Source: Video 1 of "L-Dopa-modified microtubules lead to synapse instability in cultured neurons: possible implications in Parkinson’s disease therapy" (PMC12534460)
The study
L-Dopa, the main Parkinson's disease drug, can be added to the end of α-tubulin in place of tyrosine by the enzyme TTL. The authors treat cultured mouse hippocampal neurons with L-Dopa or vehicle and examine microtubules, dendritic spines and synapses.

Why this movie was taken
It is the untreated reference, a dendritic segment of a wild-type neuron (18 days in vitro) given vehicle only, to be compared with L-Dopa-treated and TTL knockout neurons. LifeAct-RFP (magenta) labels actin, which is enriched in dendritic spines. EB3-YFP binds the plus ends of growing microtubules, which appear as moving comets. Upper panel: both markers, EB3 in green; lower panel: EB3 alone in gray. Each frame is a maximum projection of 4 confocal planes 0.7 µm apart, one frame every 5 s for 5 min; the printed clock runs from 00:00 to 05:00 (min:s). Scale bar 5 µm. Arrowheads were added by the authors.

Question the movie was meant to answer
How do growing microtubule ends behave in the dendrite, and in relation to its spines, over five minutes without L-Dopa?

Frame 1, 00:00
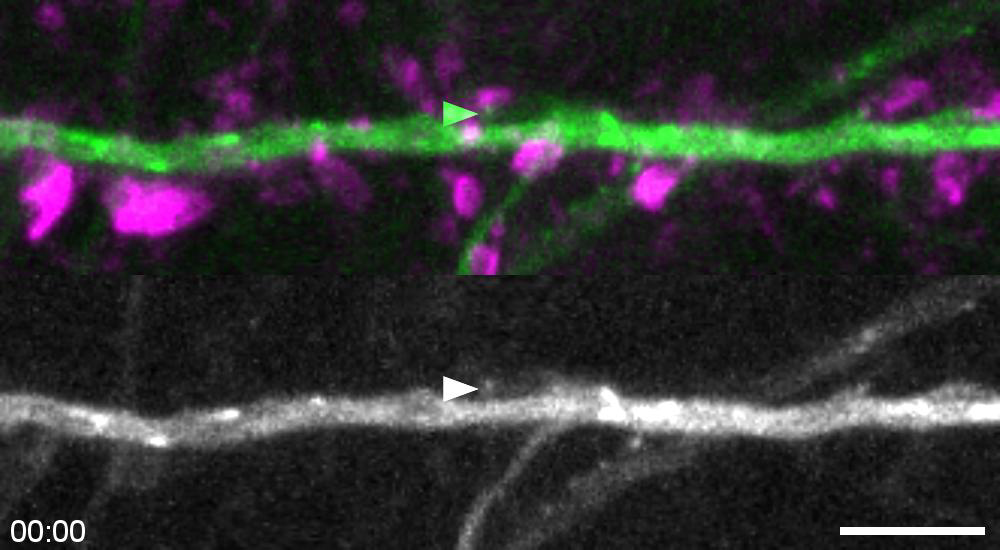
This dendrite carries its microtubules as a bundle in the shaft, while actin fills the spines, the small protrusions that receive most excitatory synapses. EB3 recognises the freshly added, GTP-like tubulin cap at a growing plus end and is lost when growth stops, so each comet reports a microtubule elongating at that moment. In other work on mature neurons, dendritic microtubules grow in both directions, and a few briefly enter spines, more often active ones, where they can deliver cargo and influence spine shape. TTL restores the C-terminal tyrosine of α-tubulin, a mark read by several plus-end proteins and motors. L-Dopa in that position could alter growth or spine entry, and this vehicle-treated cell sets the baseline.

Several microtubules are already growing: short, elongated EB3 patches stand out from the diffuse EB3 in the shaft, including separate ones beneath the large spines. Brighter stretches elsewhere may be several overlapping ends. LifeAct is concentrated in spines of varied size on both sides and is weak in the shaft. Most spines lack clear EB3, but a faint spot lies near the small spine by the arrowhead, possibly a microtubule tip entering it. Direction, speed and true entry cannot be judged from one frame.

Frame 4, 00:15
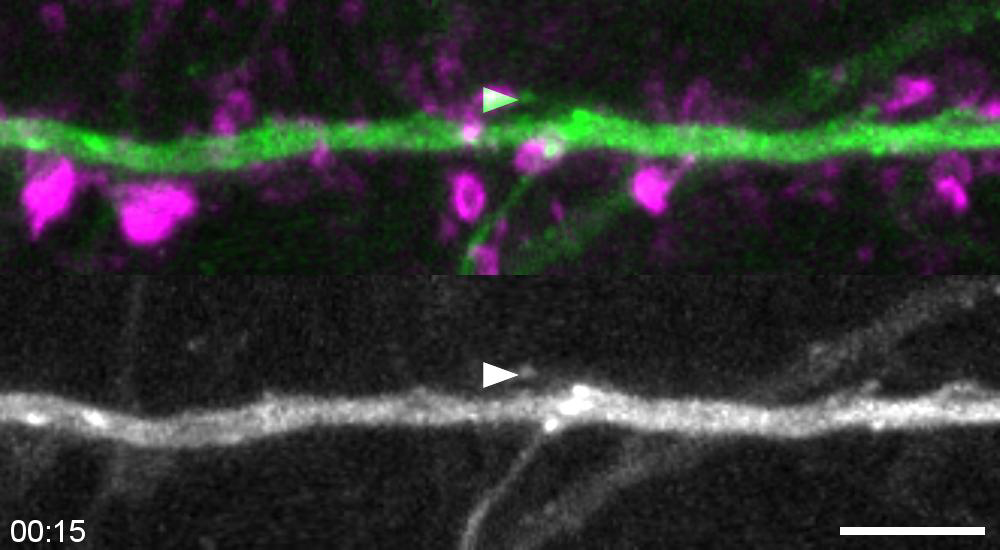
Microtubules are growing in both directions in this dendrite. In the shaft, one comet near the large spines advances to the right, while a bright group of comets in the central stretch moves left, both at roughly 0.2 µm/s. This fits the mixed polarity known in mature dendrites, with each plus end adding tubulin as EB3 leaves the older lattice behind.

Some ends leave the main bundle. The arrowheaded comet creeps about 1.3 µm along the outside of the shaft, past the small actin-rich spine into a region with little LifeAct. That weakens my earlier suggestion of spine entry; it may be growing in a thin protrusion or a neighbouring neurite. A second tip emerges from the shaft's upper edge, bends left and is lost by 00:15, so its growth probably paused or ended, or it left the imaged planes. Another left-moving tip now overlaps the edge of the spine beside the thin crossing process. It may be starting to enter, but the projection cannot exclude passage above or below. The larger spines mostly keep their places.

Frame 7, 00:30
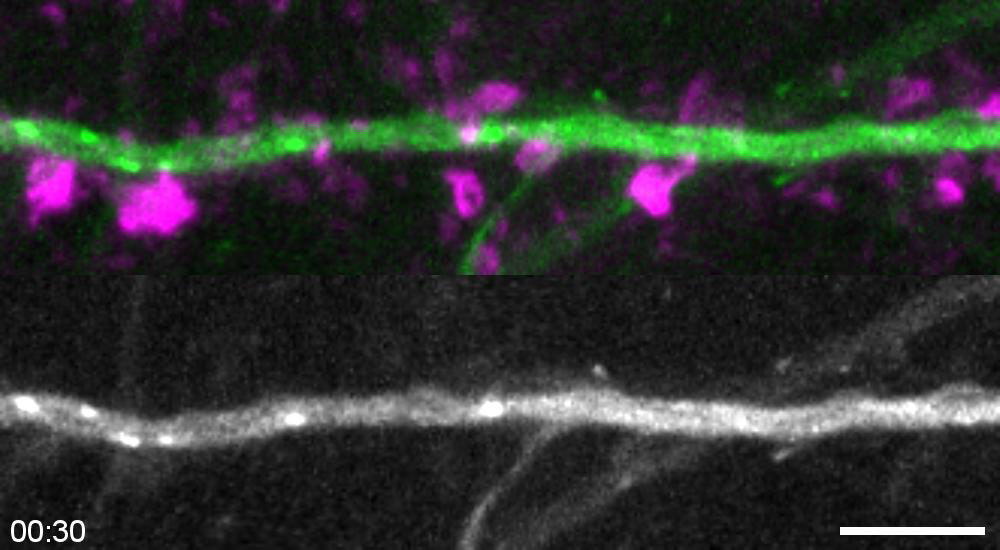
Individual microtubules are now growing past one another in the same stretch of dendrite, stronger evidence of mixed polarity. Above the large spines, one plus end advances rightward at about 0.2 µm/s and crosses a leftward one at about 00:20, and neither visibly stops. A second leftward end reaches the base of the larger big spine at 00:30, overlapping LifeAct where the spine meets the shaft. It is positioned for entry, but could simply pass beneath. The central group keeps growing left at about 0.2 µm/s, now as one compact comet.

The tip that overlapped the spine beside the thin process is no longer distinct, so that contact gave no sustained entry. Farther right, another end grows leftward, then leaves the shaft's lower edge by 00:30, slowing as it exits. LifeAct is sparse there, so this is probably a thin protrusion or another neurite rather than a mature spine. The arrowheaded comet is faint and no longer advancing at 00:20 and gone by 00:25, probably because growth stalled and stopped, or it left the imaged planes.

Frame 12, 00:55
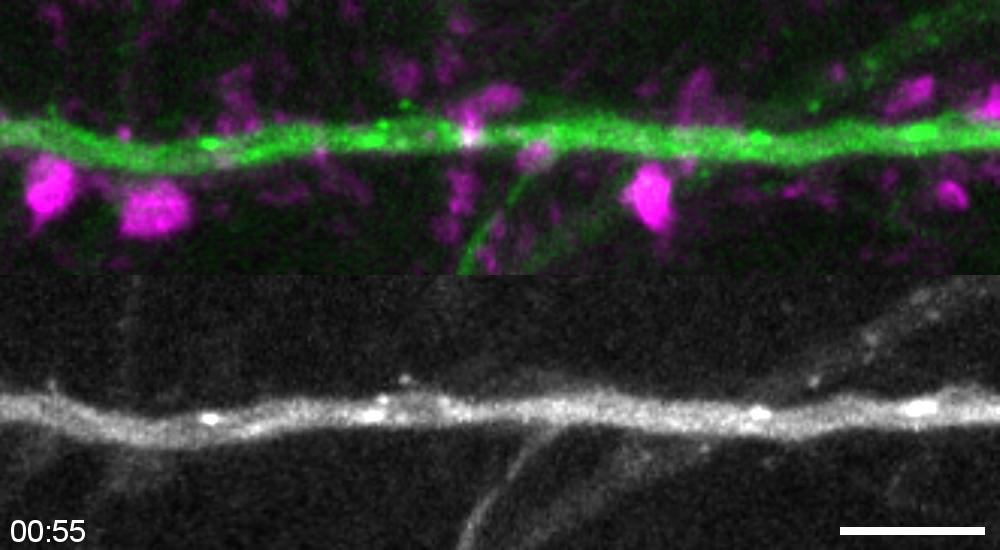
The microtubule tip that seemed poised at the base of the larger big spine did not enter it. It keeps growing leftward along the shaft at about 0.2 µm/s, crosses a rightward comet, and by 00:50 pokes through the upper edge; at 00:55 a weaker EB3 spot lies about 0.4 µm outside, so this end has left the bundle. Passing beneath a spine is therefore common here and is not evidence of entry.

The compact leftward comet probably held at least two ends. One bends out of the upper edge at 00:40, toward a weak LifeAct patch, and a small EB3 spot lingers there; another continues along the shaft to 00:50. Opposing tips also pass side by side at 00:50, right of the large spines, and the leftward one grows on.

EB3 briefly touches the large spine farther right at 00:35–00:40, but on the crossing neurite's path, so it probably belongs to that neurite. Meanwhile this spine's actin reshapes from a branched to an elongated head, which needs no microtubule entry.

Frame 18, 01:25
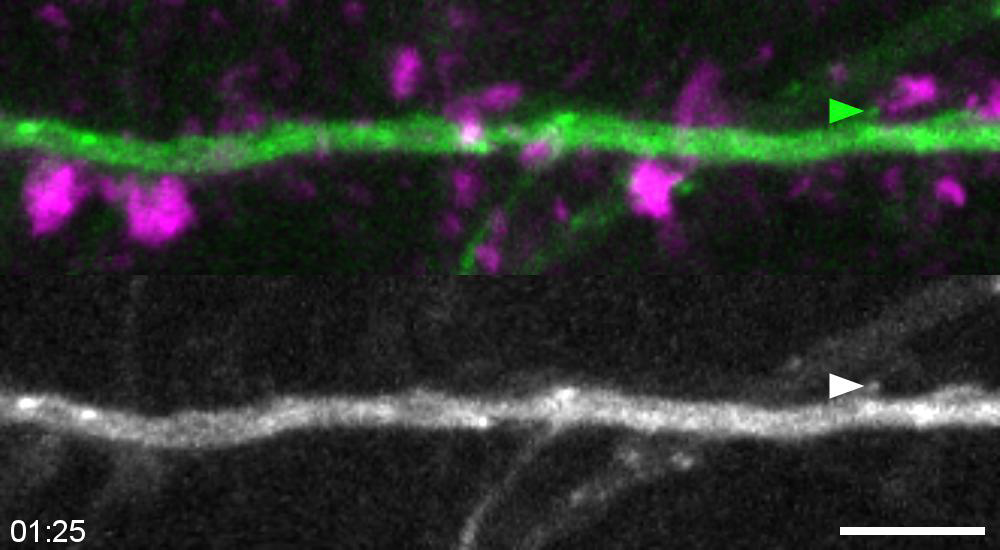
A microtubule leaves the shaft toward a spine on the right, so far the best candidate for spine entry. The arrowheaded tip breaks the shaft's upper edge at 01:15 and creeps outward at about 0.1 µm/s, slower than the shaft comets. By 01:25 its weakened EB3 spot lies just short of the LifeAct-rich head. Weakening could mean slowing growth or a tip leaving the imaged planes; entry is not yet shown.

Other ends also leave the bundle briefly. Above the smaller big spine, the tip outside the upper edge grows on, slowing, to about 1.2 µm from the shaft at 01:05 and is gone by 01:10, where LifeAct is sparse. On the right, another leaves the lower edge at 01:10 and is lost by 01:20. The EB3 spot above the central shaft is gone by about 01:10, while the small spine beyond it brightens, one coincidence that proves no link.

The larger big spine's LifeAct falls by 01:10 to about a third below its 00:30 level, then starts to recover, with no comet in its head, so actin turnover alone can resize it. EB3 at this spine's flank at 01:10 had travelled up a thin process that crosses the dendrite here, and EB3 beside the large spine farther right follows its crossing neurite; both were probably only passing.

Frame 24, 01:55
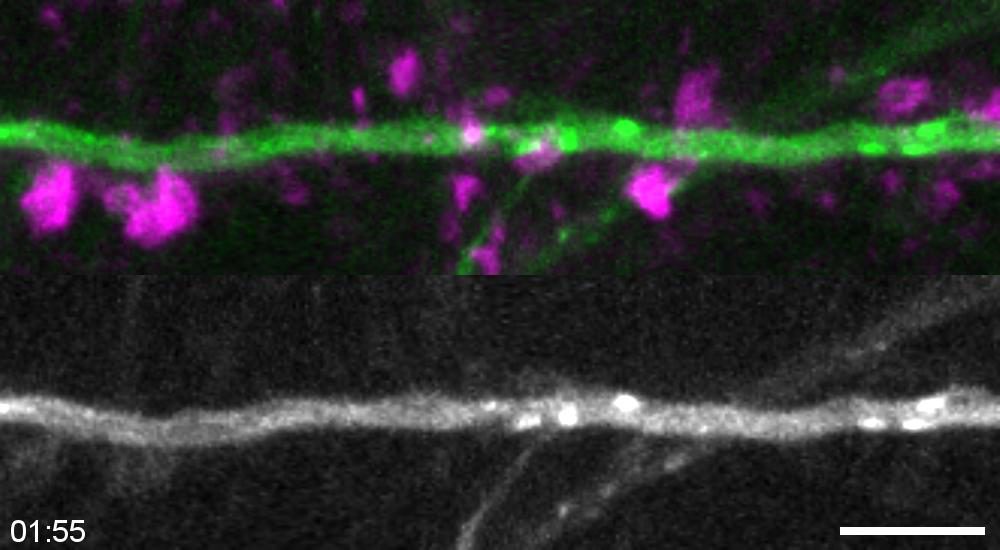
The most promising spine visit ends without the microtubule being seen inside the head. The EB3 tip is faint at 01:30, overlapping only the dim fringe of the spine's LifeAct, and gone by 01:35, so growth probably stopped at the edge of the spine, although the tip may have left the imaged planes. That spine's LifeAct changes from a compact mass to a dimmer ring. Actin turnover alone can do this, and the timing does not show that the microtubule caused it.

In the shaft, polymerisation continues at its usual pace. Two successive plus ends in the central stretch grow rightward at about 0.2 µm/s, and by 01:55 several bright comets gather in the central and right shaft, so microtubule growth remains frequent here.

The crossing neurite's trackable comets all run the same way, down toward and beyond the dendrite. Uniform polarity suggests an axon and strengthens the view that EB3 beside the large spine was only passing by. The larger big spine becomes lobed by 01:40 with no EB3 comet visible inside it.

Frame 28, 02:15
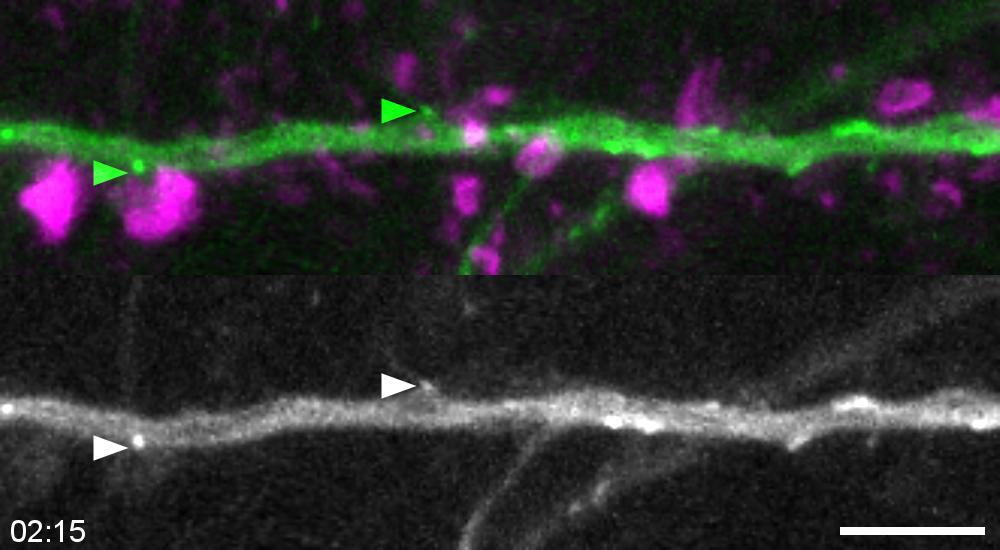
Two growing microtubule ends now reach the spine side of the shaft at once, renewing the possibility of spine entry. At the larger big spine, a faint EB3 spot appears at the lower edge of the shaft at 02:10. It becomes sharp by 02:15, touching the rim of the LifeAct-rich head but shifting only about 0.1–0.2 µm. The end is probably turning toward the spine, perhaps moving in depth, but entry is not shown. Before this contact, by 02:05, the spine's actin had already pulled in its side lobe, so this tip did not trigger that remodelling.

In the central shaft, a leftward comet reaches the upper edge around 02:05, when EB3 spots point toward a small spine. These fade at 02:10, then another spot appears on this route by 02:15, probably a second end or one returning to the imaged planes. That spine's LifeAct dims, with no proven link.

Farther right, a leftward end growing at about 0.2 µm/s bends out of the lower edge. EB3 over the large spine at 02:00 again matches the crossing neurite's traffic.

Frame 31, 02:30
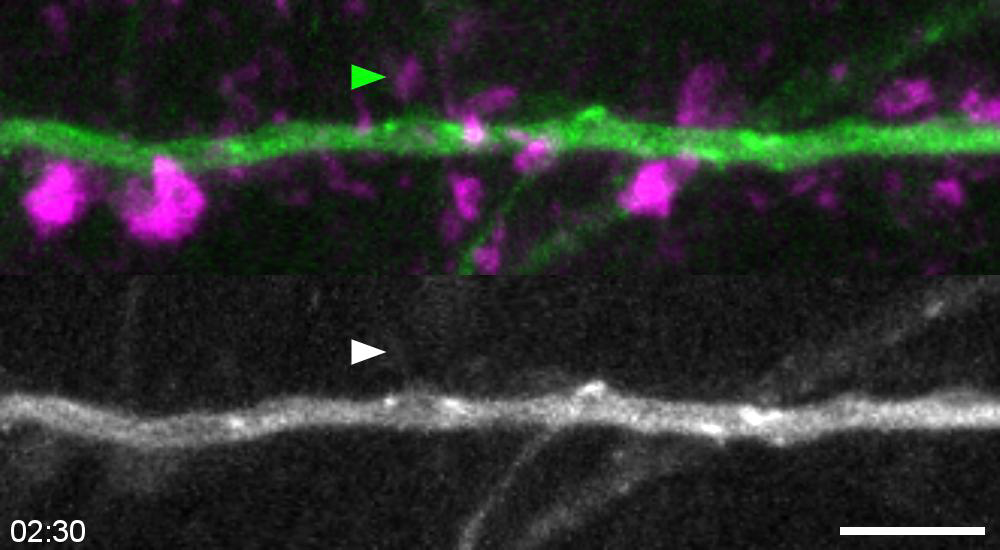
Growing microtubules now reach two dendritic spines, the strongest sign of entry so far. At the larger big spine, the end that was sharp at 02:15 has probably grown in: at 02:20 a faint but distinct EB3 spot lies about 0.8 µm farther on and about 0.5 µm outside the shaft, within the dimmer part of the LifeAct head, where the authors' arrowhead points. That step is about 0.17 µm/s, close to shaft speed. No EB3 spot remains there at 02:25, so the visit lasted only seconds, with growth stopping or the tip leaving the imaged planes; a path above or below the head cannot be excluded. Beside it the spine's actin becomes more C-shaped, pointing toward the shaft, but the dim notch already existed at 02:15, so ordinary actin turnover remains a sufficient explanation.

In the central stretch, the end heading for the small spine advances about 1.4 µm between 02:15 and 02:25, near 0.14 µm/s, and its faint EB3 spot meets the edge of the LifeAct signal. At 02:30 no distinct EB3 remains there.

In the right shaft, a leftward comet keeps its 0.2 µm/s, so growth toward spines looks occasional and short-lived against steady shaft traffic.

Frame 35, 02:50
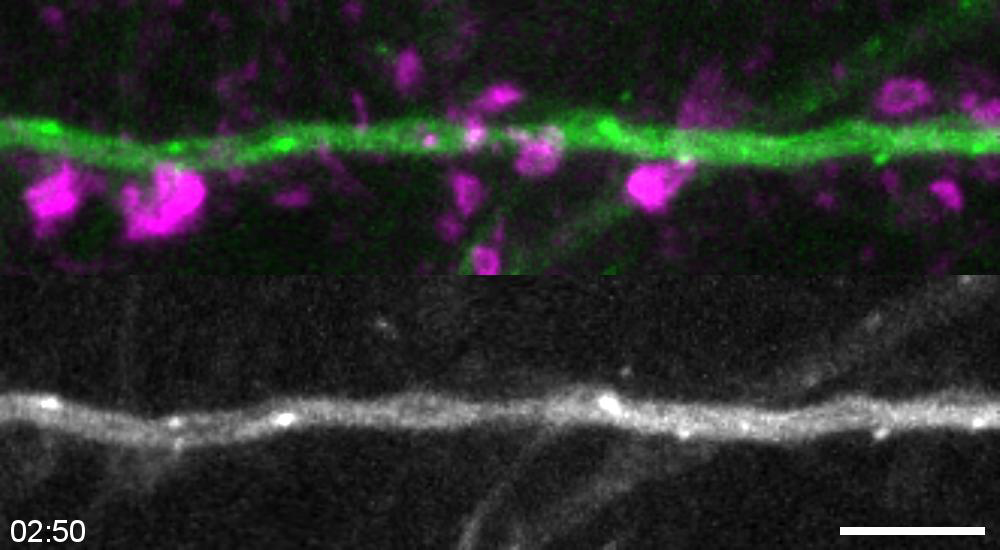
A microtubule end probably entered the larger big spine again: at 02:35 a sharp, elongated EB3 spot lies about 0.4 µm beyond the shaft's edge, within the notch of the LifeAct-rich head. It is gone from there at 02:40, so growth probably ended within seconds, although the projection still allows a tip above or below the head. At the same moment a separate spot appears about 0.75 µm away, at the spine's base, and stays there to 02:50, so another end may be poised for entry. The notch came first, so these visits did not create it.

At the small central spine, growth resumes or the tip returns to the imaged planes. EB3 reappears at the spine's edge at 02:35, moves beyond it by 02:40, then nearly stalls, and at 02:50 lies about 1 µm from the actin. That microtubule probably grew past the spine in a thin protrusion or another neurite.

Another end leaves the upper edge of the central shaft, slowing after 02:40 where LifeAct is sparse. Meanwhile a bright comet inside the shaft runs leftward at about 0.26 µm/s, so polymerisation in the bundle remains brisk while ends outside it slow.

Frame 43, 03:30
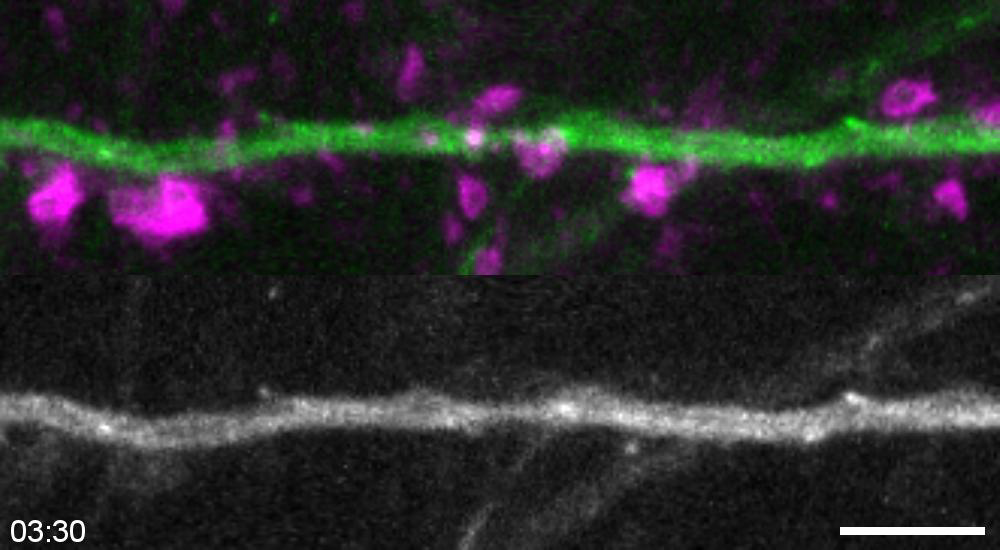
A microtubule end appears to enter the larger big spine again, and this visit lasts longer. The EB3 spot at the spine's base at 02:50 is about 0.6 µm deeper at 03:00, within the LifeAct-rich head, edges on to 03:10 and is gone by 03:15. If this is one end, it crept in at about 0.05 µm/s, well below shaft speed. The repeat strengthens the case for entry, although the projection cannot settle depth. The spine's LifeAct peaks at 03:05, about a third above its 02:10 level, then declines as the head spreads sideways. In other work even a single entry is followed by rapid spine enlargement (PMC3214068), but this spine regained as much actin after 01:10 with no comet seen inside, so a cause is not shown.

Beneath it, a leftward end passes the base and, near 03:15, crosses a rightward one without either visibly stopping. Right of the large spines, two ends in turn leave the upper edge by the same route, at 02:55–03:10 and 03:20–03:30, each ending beside weak LifeAct, so an exit route can be reused. Farther right, an end leaves the lower edge by 02:55, stalls, and is lost after 03:05. EB3 around the large spine there still mostly follows the crossing neurite.

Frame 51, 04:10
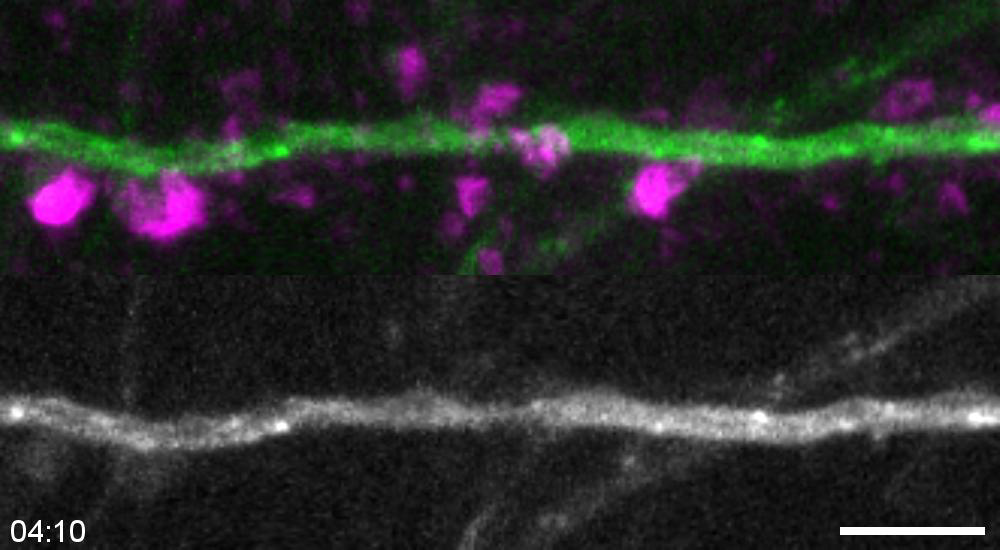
Microtubule growth stays busy in the shaft, but no plus end is seen inside either of the two large spine heads over these 40 s, so visits there remain intermittent. The larger one still remodels: by 03:50 its actin again sends a lobe toward the shaft around a notch, with no distinct EB3 in it. This repeats the earlier C-shape and weakens any link between that shape and the recent visit; local actin turnover is enough. Its neighbour condenses into a compact, bright head by 03:45, also without a comet.

Farther right, two ends appear to grow leftward in tandem at about 0.14 µm/s, somewhat slower than most shaft comets. The trailing one starts at the upper edge at 03:30 but continues along the shaft, so touching the membrane does not commit an end to leaving.

From 03:55 to 04:05 a distinct EB3 spot sits almost still beside the small central spine, within about 0.3 µm of where a tip stalled at 02:45–02:50, and has nearly faded by 04:10. No path from the shaft is visible this time, so it is either another end using that route or one in a neighbouring neurite.

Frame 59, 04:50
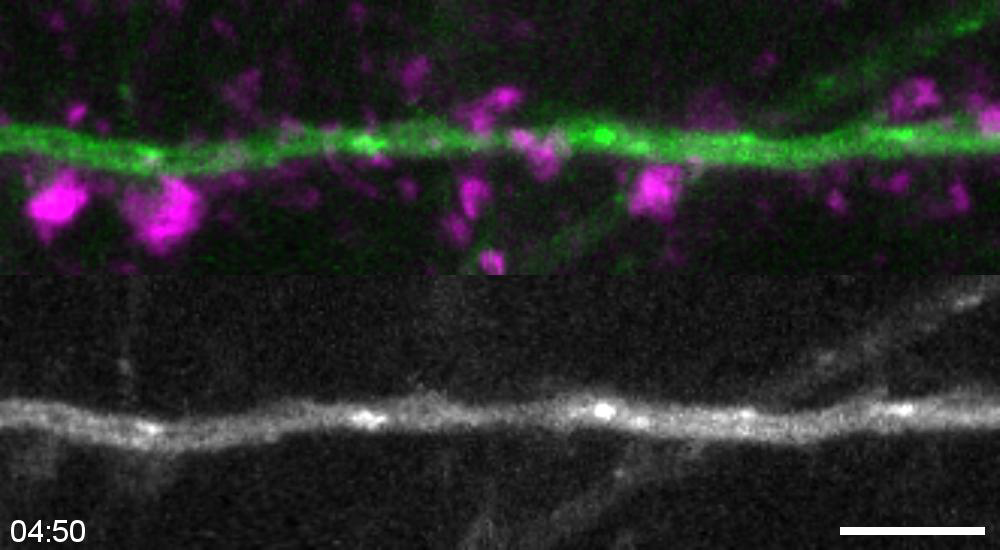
The microtubule bundle keeps growing briskly while no plus end is seen inside the large spine heads. The clearest example is a bright EB3 comet in the right shaft that runs leftward about 7 µm between 04:25 and 04:50, near 0.28 µm/s, among the faster here. A weaker end there grows the opposite way at about 0.13 µm/s, so polarity is mixed in this stretch too. The fast comet passes the large right-hand spine around 04:45 without turning in. That spine's actin dims and squares off, more likely through its own turnover.

Farther left, the comet beyond the larger big spine grows rightward at first at about 0.17 µm/s, then probably slows, while another runs leftward toward it at about 0.2 µm/s. Three distinct ends there at 04:25 are indistinct at 04:30. One is bright again at 04:35, on the same rightward course, so part of this loss was probably a local focus shift rather than growth stopping. Two EB3 spots above the larger spine at 04:45 look merged at 04:50, probably ends meeting in the shaft.

The small central spine's actin rises until about 04:20, after the EB3 spot beside it has faded, then dims well below that level. With one such sequence, the link remains unresolved.

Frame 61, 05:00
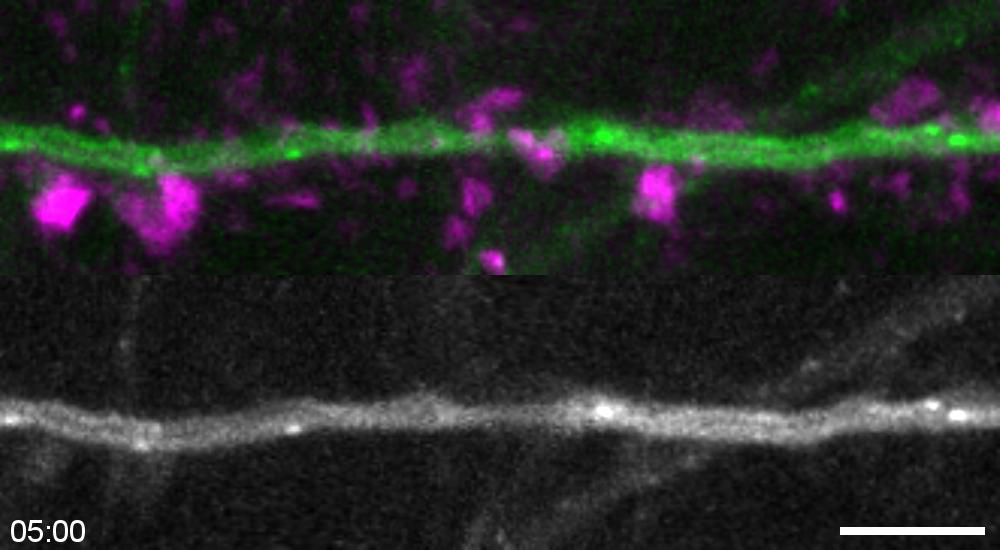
The dendrite ends the five minutes as it began, with frequent microtubule growth in the shaft and only rare, brief visits to spines. The bright leftward comet that had passed the large right-hand spine loses its compact EB3 by 04:55, so its growth probably paused or ended. A bright spot returns at the same place at 05:00. It could be a second end arriving from about 1.4 µm behind, but the faint spot there barely moved from 04:50 to 04:55, so the first end growing again or coming back into focus is equally possible. The comet right of the larger big spine is also indistinct at 04:55; the spot about 2.6 µm to its left at 05:00 could be a leftward end or a new one.

At that spine's base, EB3 reaches the lower shaft edge at 05:00, facing the actin notch, but not the head. Its actin had already dimmed and opened into a V, again without a visible visit.

For this vehicle-treated cell, the baseline is mixed-polarity shaft growth, usually around 0.2 µm/s, with three probable entries into one spine. L-Dopa effects need comparison across cells.

